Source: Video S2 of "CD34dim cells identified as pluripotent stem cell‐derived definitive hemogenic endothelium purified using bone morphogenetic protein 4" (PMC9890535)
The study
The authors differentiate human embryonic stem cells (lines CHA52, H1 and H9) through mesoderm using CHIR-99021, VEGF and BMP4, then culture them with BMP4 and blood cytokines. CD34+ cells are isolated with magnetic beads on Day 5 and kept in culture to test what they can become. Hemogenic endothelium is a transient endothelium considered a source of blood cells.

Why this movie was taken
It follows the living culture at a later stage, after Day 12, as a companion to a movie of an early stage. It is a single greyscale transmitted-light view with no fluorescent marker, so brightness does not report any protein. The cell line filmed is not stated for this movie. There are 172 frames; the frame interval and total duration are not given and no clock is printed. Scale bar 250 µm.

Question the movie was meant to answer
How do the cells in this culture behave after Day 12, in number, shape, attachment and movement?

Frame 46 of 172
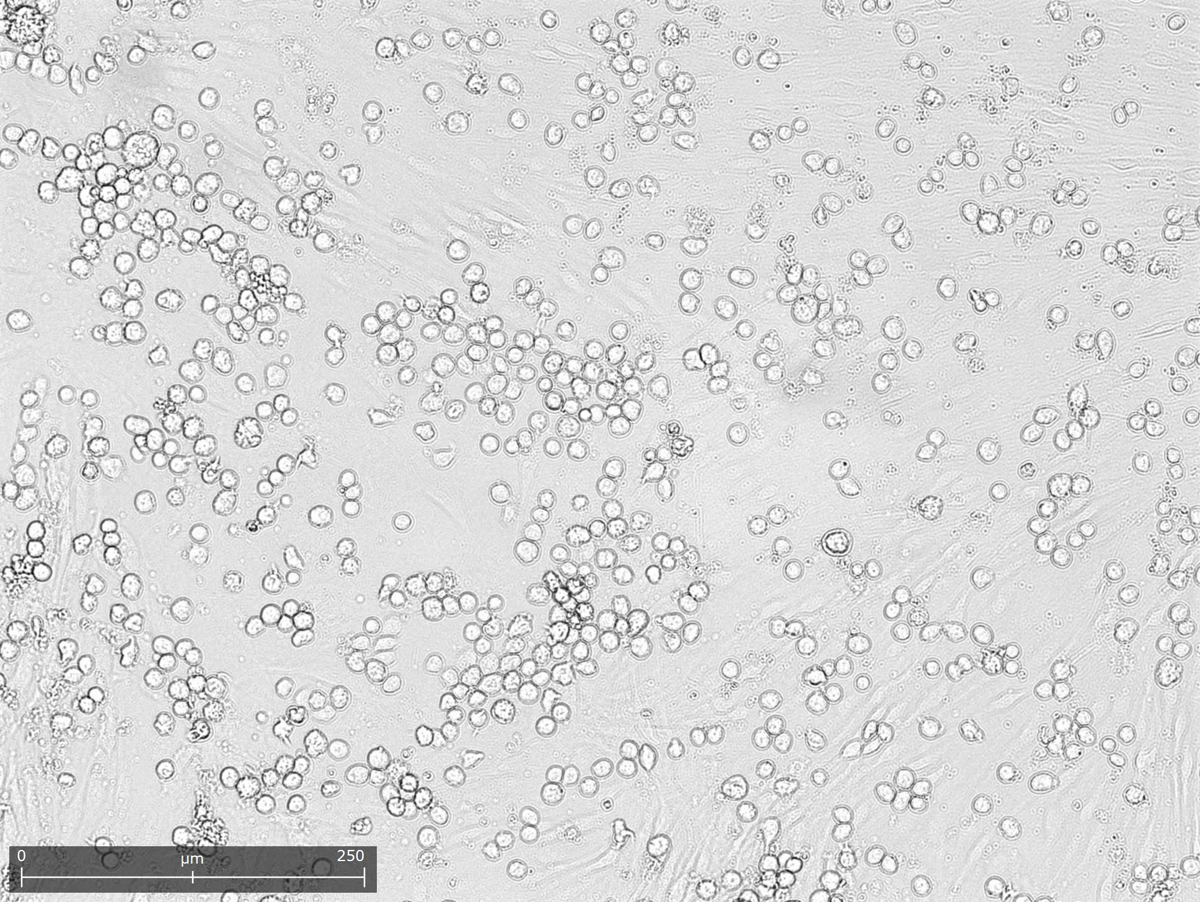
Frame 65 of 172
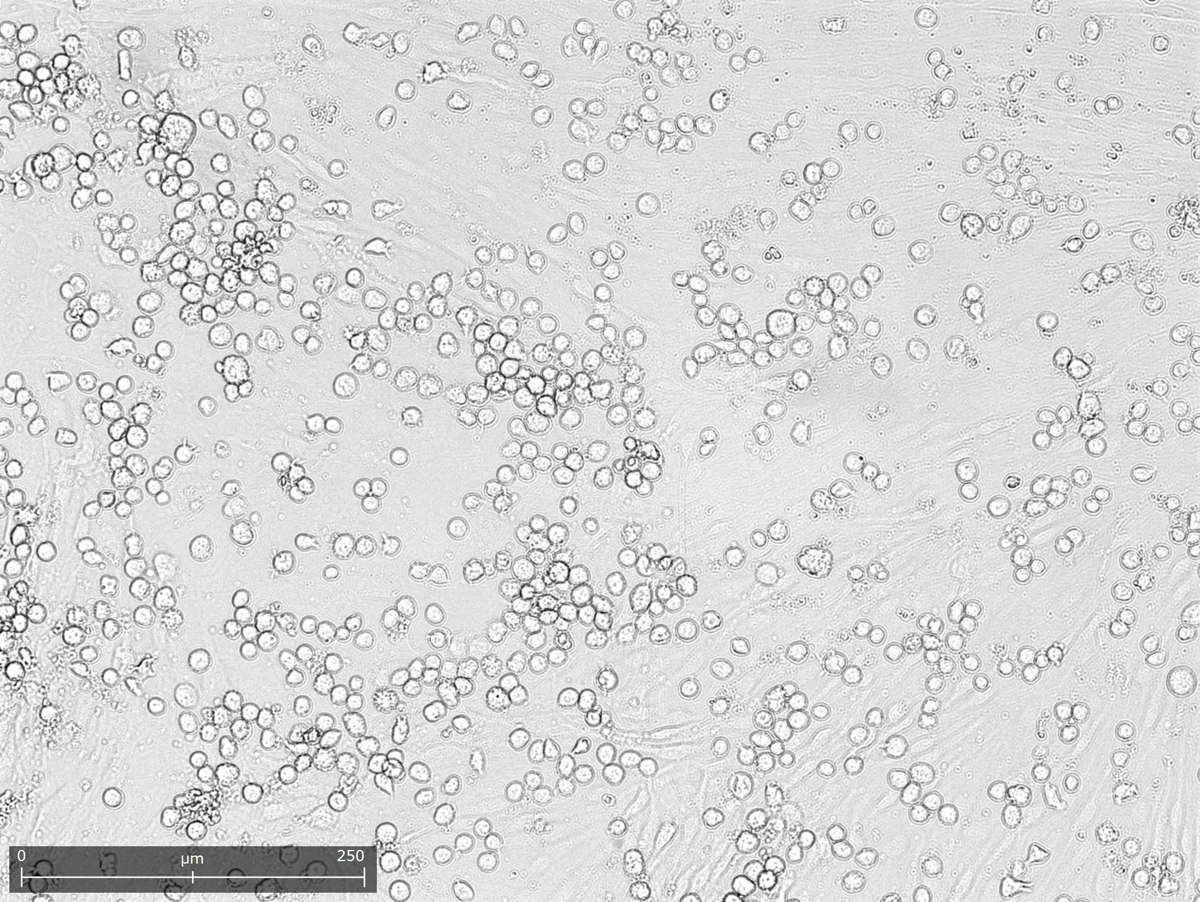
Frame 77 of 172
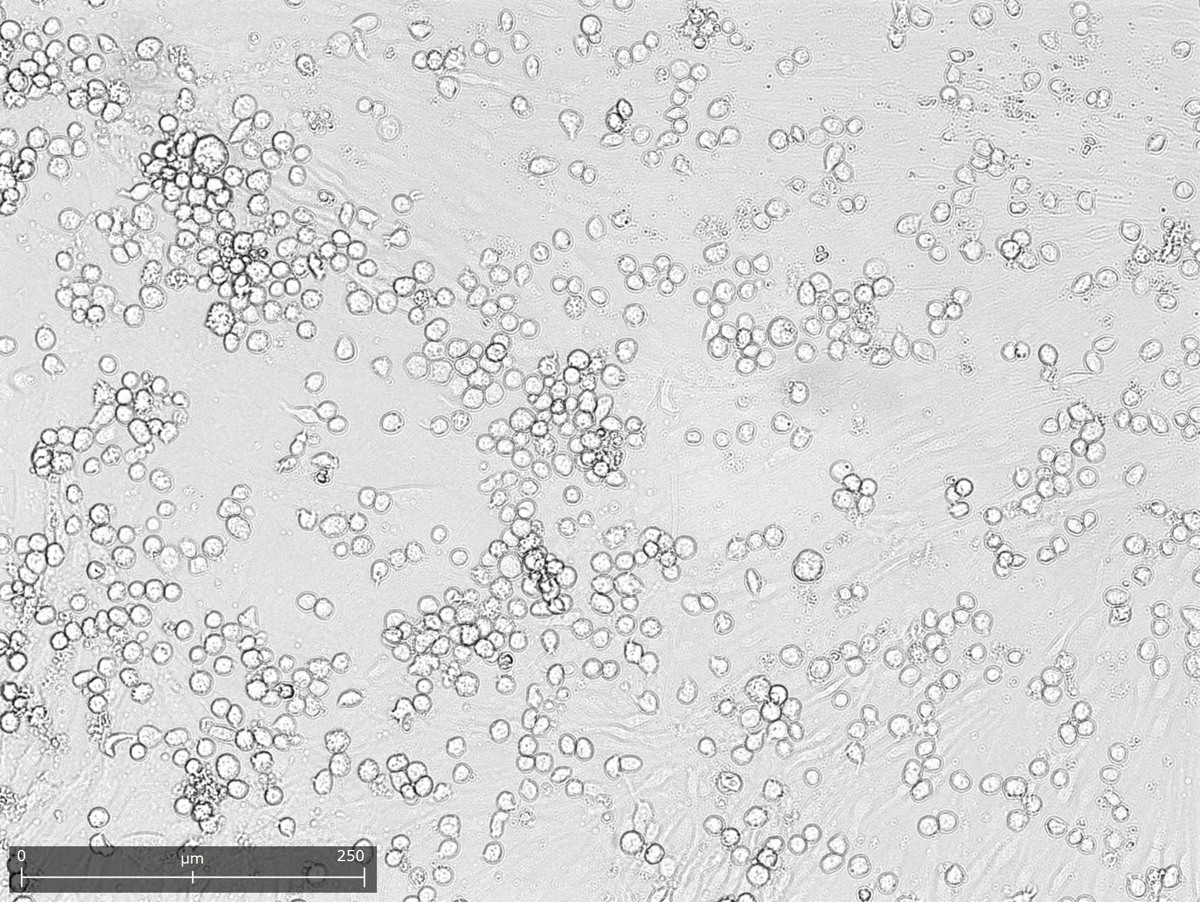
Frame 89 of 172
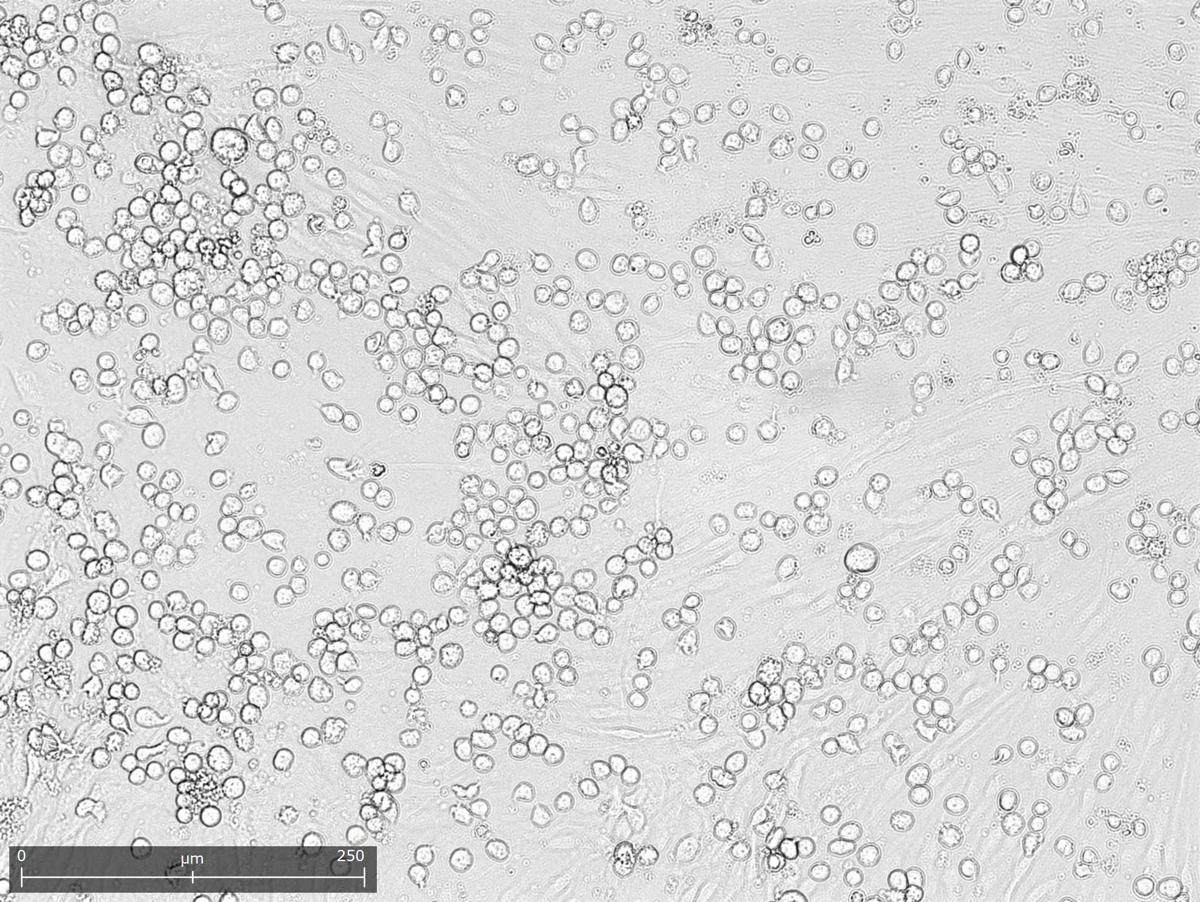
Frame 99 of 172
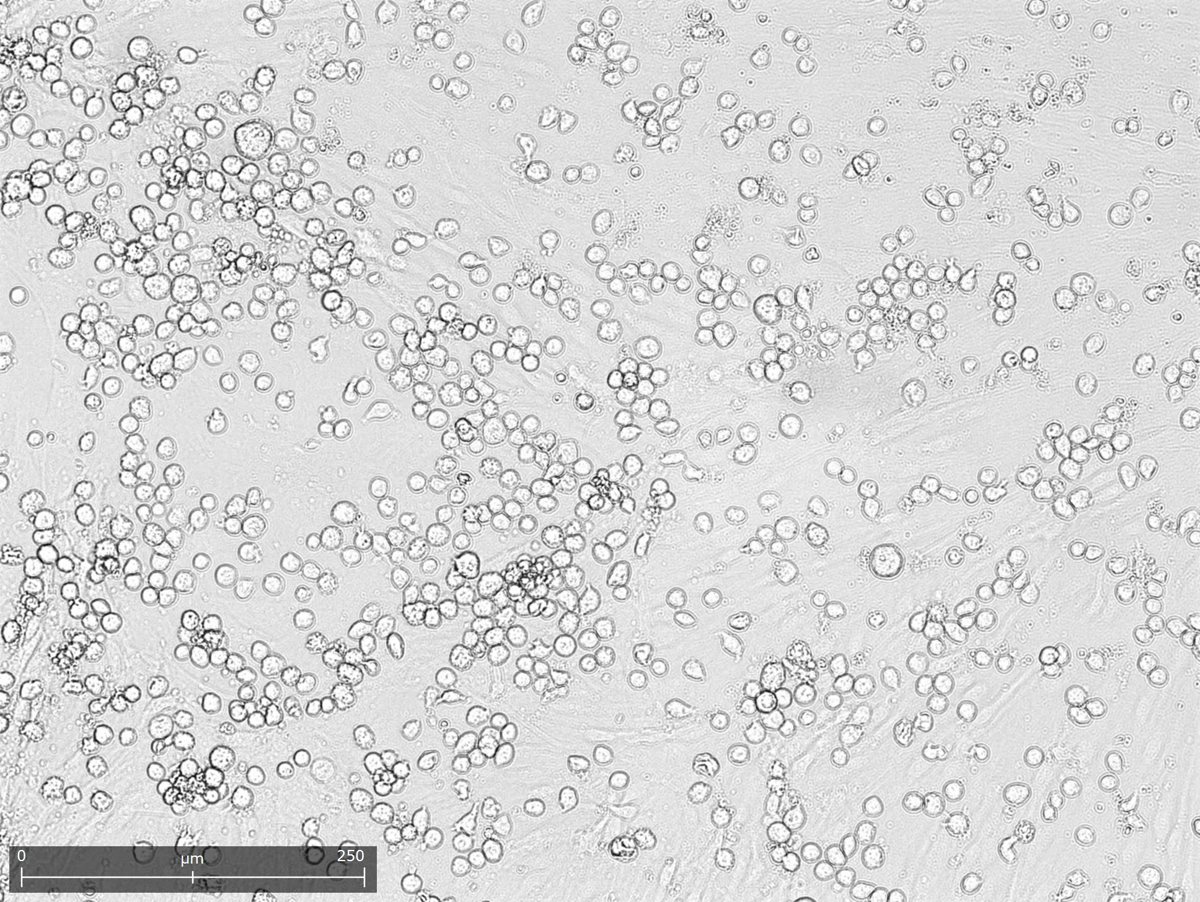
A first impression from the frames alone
One giant cell starts cleavage twice and rejoins both times. Seen in frames: the cell breaks into lobes around frames 40-43 and is a single round cell again by frame 45. It then stays round for about 80 frames, lobes deeply at frames 125-126, and is single again by frame 127. Established knowledge: early megakaryocytes become polyploid by furrowing and then regressing (PMC3021501). Inference: one live cell may pass through two successive endomitotic cycles. The second attempt makes a single accident less likely. Tetraploid failure in a culture-adapted pluripotent line, or reversible blebbing, would look similar without markers.

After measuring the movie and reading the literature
Giant blood-culture cell splits, then mostly rejoins, twice
In a stem-cell-derived blood culture, one giant cell about 30 micrometres wide cleaved into three or more lobes on two occasions and became a single giant again each time, although after the first cleavage one small cell probably stayed out.

Not tested first: the movie has no chromatin, membrane or lineage marker, so mitosis, ploidy and megakaryocyte identity are inferences.

The first reader was right about the main event. The largest smooth cell in the upper-left crowd can be followed as one object through all 172 frames. It rounds, is lobed at frame 40, is three outlined bodies at 42-43, an elongated cell at 44 and one round cell at 45. Some 84 frames later it is deeply lobed at 125 and single at 127, and stays single. Overlapping neighbours cannot explain this, because the giant's own outline disappears and returns.

One correction: complete rejoining was seen once. In the first event the two large bodies merged while a smaller one, with no visible source among earlier neighbours, kept its own outline through frame 47. The volume at frame 45 agrees with the two large bodies, but the giant is back to full size by frame 48, and the second event shows a similar dip with no escape, so volume does not settle it. A passing neighbour remains possible.

Across four giants followed in two movies, three cleaved, four times in all: one complete return, two partial, one unresolved. The second giant is four-lobed at frame 125 and three bodies at 126-128; two merge, the third stays apart until they leave the view. That is incomplete division, and it weakens a plain endomitosis reading. The third did not cleave. In the early movie one giant divides several ways, but crowding hides the outcome. Three ordinary divisions gave daughters that stayed apart, for short follow-ups only. Repetition was seen in one cell.

The best explanation is multipolar cleavage followed by late, sometimes partial, cytokinesis failure. Megakaryocyte lineage is plausible, since thrombopoietin is present, but an abnormal polyploid cell or another giant-cell type fits nearly as well, and sister fusion or blebbing is not excluded.

The paper calls the movie erythropoiesis. Figures 1-5 and the supplementary legends show no dividing giant. The nearest opened work shows furrow regression in a megakaryoblastic line; human hepatocytes do the same late. That summary also says later megakaryocyte cycles show no ingression, so deep furrowing repeated in an already giant cell is the part left as unusual. I score it as a new case of a known kind, from one cell plus one partial companion. Faster imaging with chromatin, membrane and CD41 reporters would decide it.

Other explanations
1. Neighbours overlapping the giant: about 3%. Against: the giant's round outline vanishes while lobes are present and returns when they merge. This was the first reader's refutation test and it came out against overlap.
2. Reversible blebbing or a dying cell: about 10%. Against: few, cell-sized, separately outlined lobes; prior rounding; survival 46 frames after event 2. For: no chromatin data, and frame 126 shows lobes inside one outline. Not excluded.
3. Complete abscission, then sister-cell fusion: about 15%, mainly A event 1 and B. For: bodies look separate for two or three frames. Against: a thin bridge would be invisible at 0.74 µm/px. Untested.
4. Lineage: abnormal polyploidy in a culture-adapted line, or another giant-cell type, and not megakaryocyte endomitosis: about 45%. For: three- and four-way cleavage with unequal or separate products fits extra centrosomes equally well; cell line not stated and no karyotype text found.
5. The small body in A event 1 was a passing neighbour: about 25%. Against: no small cell at its position in frame 40, and the nearest candidate is followed elsewhere. If true, event 1 was a complete rejoining.

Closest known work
NEAREST, OPENED: PMC3021501, time-lapse of Dami megakaryoblastic cells; a furrow regressed in 12.5% of CIB1-overexpressing and 2% of mock cells. It cites earlier work for regression in early megakaryocytes and possibly no furrow in mature ones. Same: furrow, then regression. Differs: a cell line; in the passages read, no multi-lobed repeat in one giant.
PMC11090133 (opened): human hepatocyte organoids; late furrow regression, and binucleate cells that divide again to two, three or four nuclei. States the first-cycle-only furrowing rule for megakaryocytes. Differs: tissue; no same-cell repeat in the passages read.
PMC4751386 (opened): incomplete cytokinesis and fusion both make polyploid osteoclasts. Differs: lineage and inducer.
PMC9957731 (opened): multipolar endomitosis in polyploid giant cancer cells, with chromatin markers.
PMC5671672 (opened): cytokinesis-blocking drugs raise megakaryocyte ploidy; no comparable live sequence found.
PMC6721694 (abstract only): multipolar divisions of polyploid cancer cells after heat stress.
PMC3306542 (not in the open collection).
LEFT AS NEW: one unlabelled giant in a human stem-cell blood culture cleaving in a multi-lobed way and re-merging twice, with one partial case beside it.

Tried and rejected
A coarse automatic track failed in the crowd; eye tracking in every frame replaced it. Some first circle fits missed giant B and S1 cells and were redone; visible misses were discarded, including B at frames 141-142 and several S1 bodies. An automatic census of giants (every 12th frame) had A among its top seven hits in all 15 S2 frames, but B only from frame 100 and mostly false hits on stroma in S1, so no rate per giant is claimed. S1: a giant at frame 95 becomes about three bodies by 98 and a giant is present at 114 in the same cluster; overlap at 113 prevents a re-fusion claim. Giant B at frames 44-46 was a smaller cell lying over it. A volume loss in A event 1 is not claimed.

